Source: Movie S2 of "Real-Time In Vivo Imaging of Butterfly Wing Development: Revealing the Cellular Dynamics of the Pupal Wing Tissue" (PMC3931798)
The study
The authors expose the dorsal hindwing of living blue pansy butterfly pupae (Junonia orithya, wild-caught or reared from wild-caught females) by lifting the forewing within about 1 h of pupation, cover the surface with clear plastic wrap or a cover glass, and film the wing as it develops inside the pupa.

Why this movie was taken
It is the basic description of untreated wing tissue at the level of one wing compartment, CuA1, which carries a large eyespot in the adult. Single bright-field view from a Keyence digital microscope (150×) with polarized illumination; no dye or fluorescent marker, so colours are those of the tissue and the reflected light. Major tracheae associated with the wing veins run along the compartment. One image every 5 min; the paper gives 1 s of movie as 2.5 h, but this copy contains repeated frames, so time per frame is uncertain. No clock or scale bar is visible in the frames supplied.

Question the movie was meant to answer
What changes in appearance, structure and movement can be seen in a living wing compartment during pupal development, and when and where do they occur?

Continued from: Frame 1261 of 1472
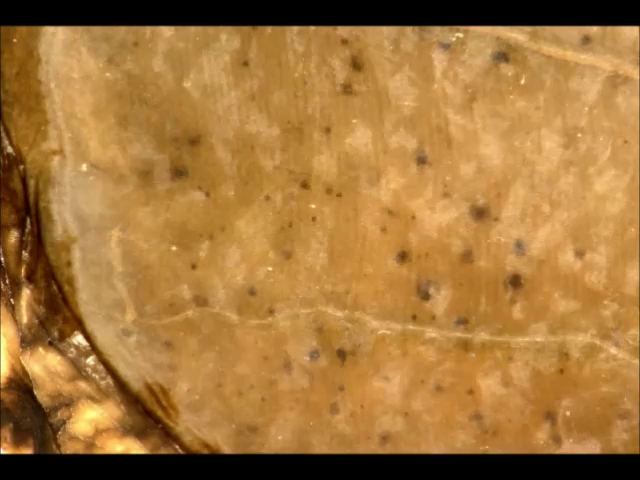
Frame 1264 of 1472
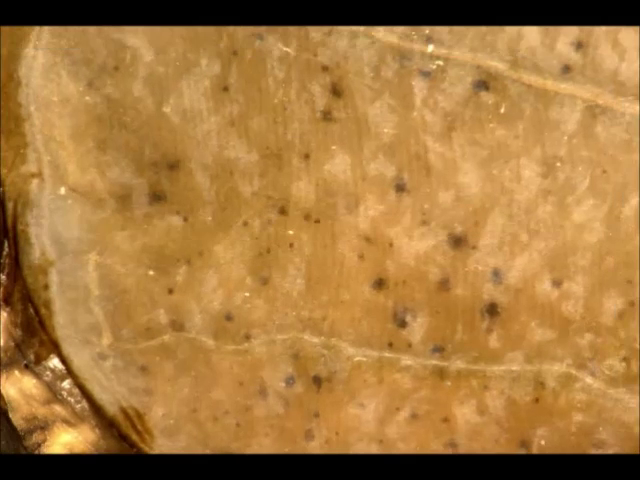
The wing itself is not reshaping here. The tracheae, marginal branch, scale-cell rows, dark foci and surface specks all move together by frame 1263, and so does the body tissue beyond the wing edge, with only a slight common rotation. Earlier wing movements deformed the sheet while the specks and margin stayed put. This one is therefore probably a shift of the whole pupa, or a repositioning under the lens, rather than contraction or a hemolymph pressure change within the wing. More of the anterior trachea returns to view for the same reason, so CuA1 has not narrowed again.

The waves in the posterior trachea and the spacing of the foci are carried along unchanged. The foci and pale mottling also keep their positions relative to each other, which shows no new melanization or clearing over this short interval. Foci are also visible beyond the anterior trachea, and still no eyespot pattern is evident.

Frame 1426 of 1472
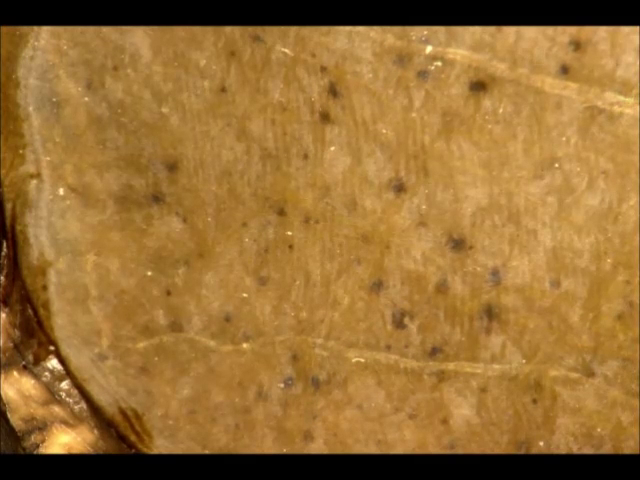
The wing surface is becoming a more continuous, finely streaked layer, probably as scales grow and mature along their rows. Broad pale patches in proximal CuA1 lose their outlines mostly between frames 1318 and 1345, while fine streaks perpendicular to the tracheae spread across them. This makes permanent tissue damage a less likely cause of those patches, though degeneration elsewhere is not excluded.

The dark foci hold their positions, but several blur. One near the proximal posterior trachea changes from a compact spot to one crossed by streaks running with the rows, which suggests that scales or cloudy tissue now lie over it. The same covering could hide the proximal end of the posterior trachea, whose distal waves persist.

Beside the margin, a pale yellowish patch brightens by frame 1291 and blends away by 1345, perhaps moving fluid or underlying tissue. The orange cast turns yellow-brown throughout, including the tracheae, so lighting may contribute. No eyespot or patterned scale pigment is evident.

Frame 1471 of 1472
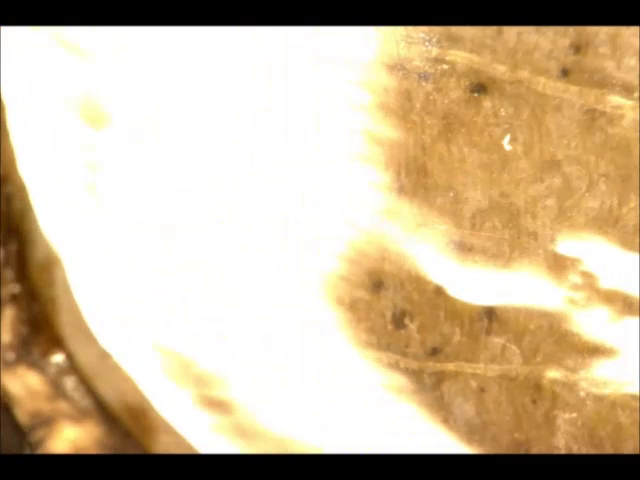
The wing's surface, rather than its epithelium, probably changes here, as cuticle or the plastic covering separates from the tissue. By frame 1429 many surface specks vanish, a small bright mark appears between the tracheae, and a hooked thread shows over the proximal posterior trachea; the light also jumps over the whole view, so the cover may have been disturbed. Strong reflection then starts at two separate places by about frame 1444, the distal anterior edge and the proximal midline. By 1450 it saturates much of the distal wing and the two areas have joined, and by 1456 it covers nearly half the view, then slows. Air gaps left by retreating fluid fit this better than white scale pigment, which should build up within the scale rows.

Where CuA1 stays visible, tracheae and dark foci keep their places and fine streaks persist, so the sheet has not moved much or torn there. By 1471 the marginal streaks are lost from view and the nearby body tissue blurs, perhaps as the layer lifts further. Drying, handling or natural cuticle separation could each be responsible. Distal tissue can no longer be judged; no eyespot or patterned scale pigment is evident in what remains visible.

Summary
The pupal hindwing is a sac of two epithelia supplied by hemolymph and tracheae. From frame 1 to 319 the clear sheet clouds, probably as the epithelium thickens, and a marginal band, perhaps the bordering lacuna, appears by about frame 94. From about 343 to 840 the wing makes repeated, brief, reversible contraction pulses, strongest around 385 to 517, which narrow proximal CuA1 by up to about a sixth while the margin stays fixed. Meanwhile a pale, sharp-edged sheet, probably the ventral epithelium, advances distally beneath the tracheae, pulled back in each pulse and then settling farther on, and masks many tracheole segments. Probable scale-cell rows become distinct by 635 to 700. From about 690 a marginal tracheal branch and distal tracheoles move proximally while CuA1 widens lastingly; then the pulses stop. Brown bodies collect by 875 to 913, scattered dark foci grow from about 1071, pale mottling follows, and the posterior trachea buckles from 1166. Streaks cover the surface by 1426, and from 1444 glare, probably from a separating surface layer, hides the distal wing.

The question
The movie answers partly. Movement shows best: contraction pulses (343 to 840), distal advance of the lower sheet (322 to about 1261), proximal drift of the distal tissue (508 to 553, and again after 622), and widening, proximally by about a fifth (346 to 514) and mid-compartment by about a tenth (694 to 853). Movement is greatest away from the margin. Structure shows as the marginal band, scale rows and loosened trachea. Appearance shifts from translucent to cloudy, then mottled and finely streaked (1102 to 1426), but sudden lighting steps, as at 571, 703, 916 and 1429, may mark filming breaks and confuse tint changes. The ring and midline patch stay with the cuticle, which may still overlie the eyespot centre, and no patterned pigment forms. Individual cells, the force behind the pulses and exact times in hours remain unresolved.

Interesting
First, the pulses and the lower sheet are coupled: each pulse pulls the sheet back, and it then often settles farther distally, as in a ratchet. Similar contractions and ventral-epithelium expansion are reported in other butterflies (PMC6237780). In a lycaenid hindwing, pulses came one to five times an hour between 14 and 71 h after pupation (PMC8320941); at 5 min per frame, roughly one an hour here would fit. Confidence is high for the pulses, moderate for the sheet's identity, and low that pulses drive it, because it still creeps after they stop. Labelling the ventral layer and blocking contraction would test this.

Second, dark foci enlarge in place and travel with the wing, ignoring scale rows. Another wing in this study shows a few small dark points, but one that went on to make pigment pattern shows no such spread of dark foci. Immune melanization is possible, although hemocyte melanization was not seen at wounds in this species (PMC11856899). Histology, microbial culture and sterile controls would help.

Third, the sheet deforms against a fixed margin, then its marginal branch moves inward and the posterior trachea buckles. Peripheral adjustment, which loosens tracheae in other butterflies (PMC8320941), would explain this. Another exposed wing in this study bends its tracheae before pigmenting, so buckling need not mean damage. Following labelled dorsal and ventral edges would test it.

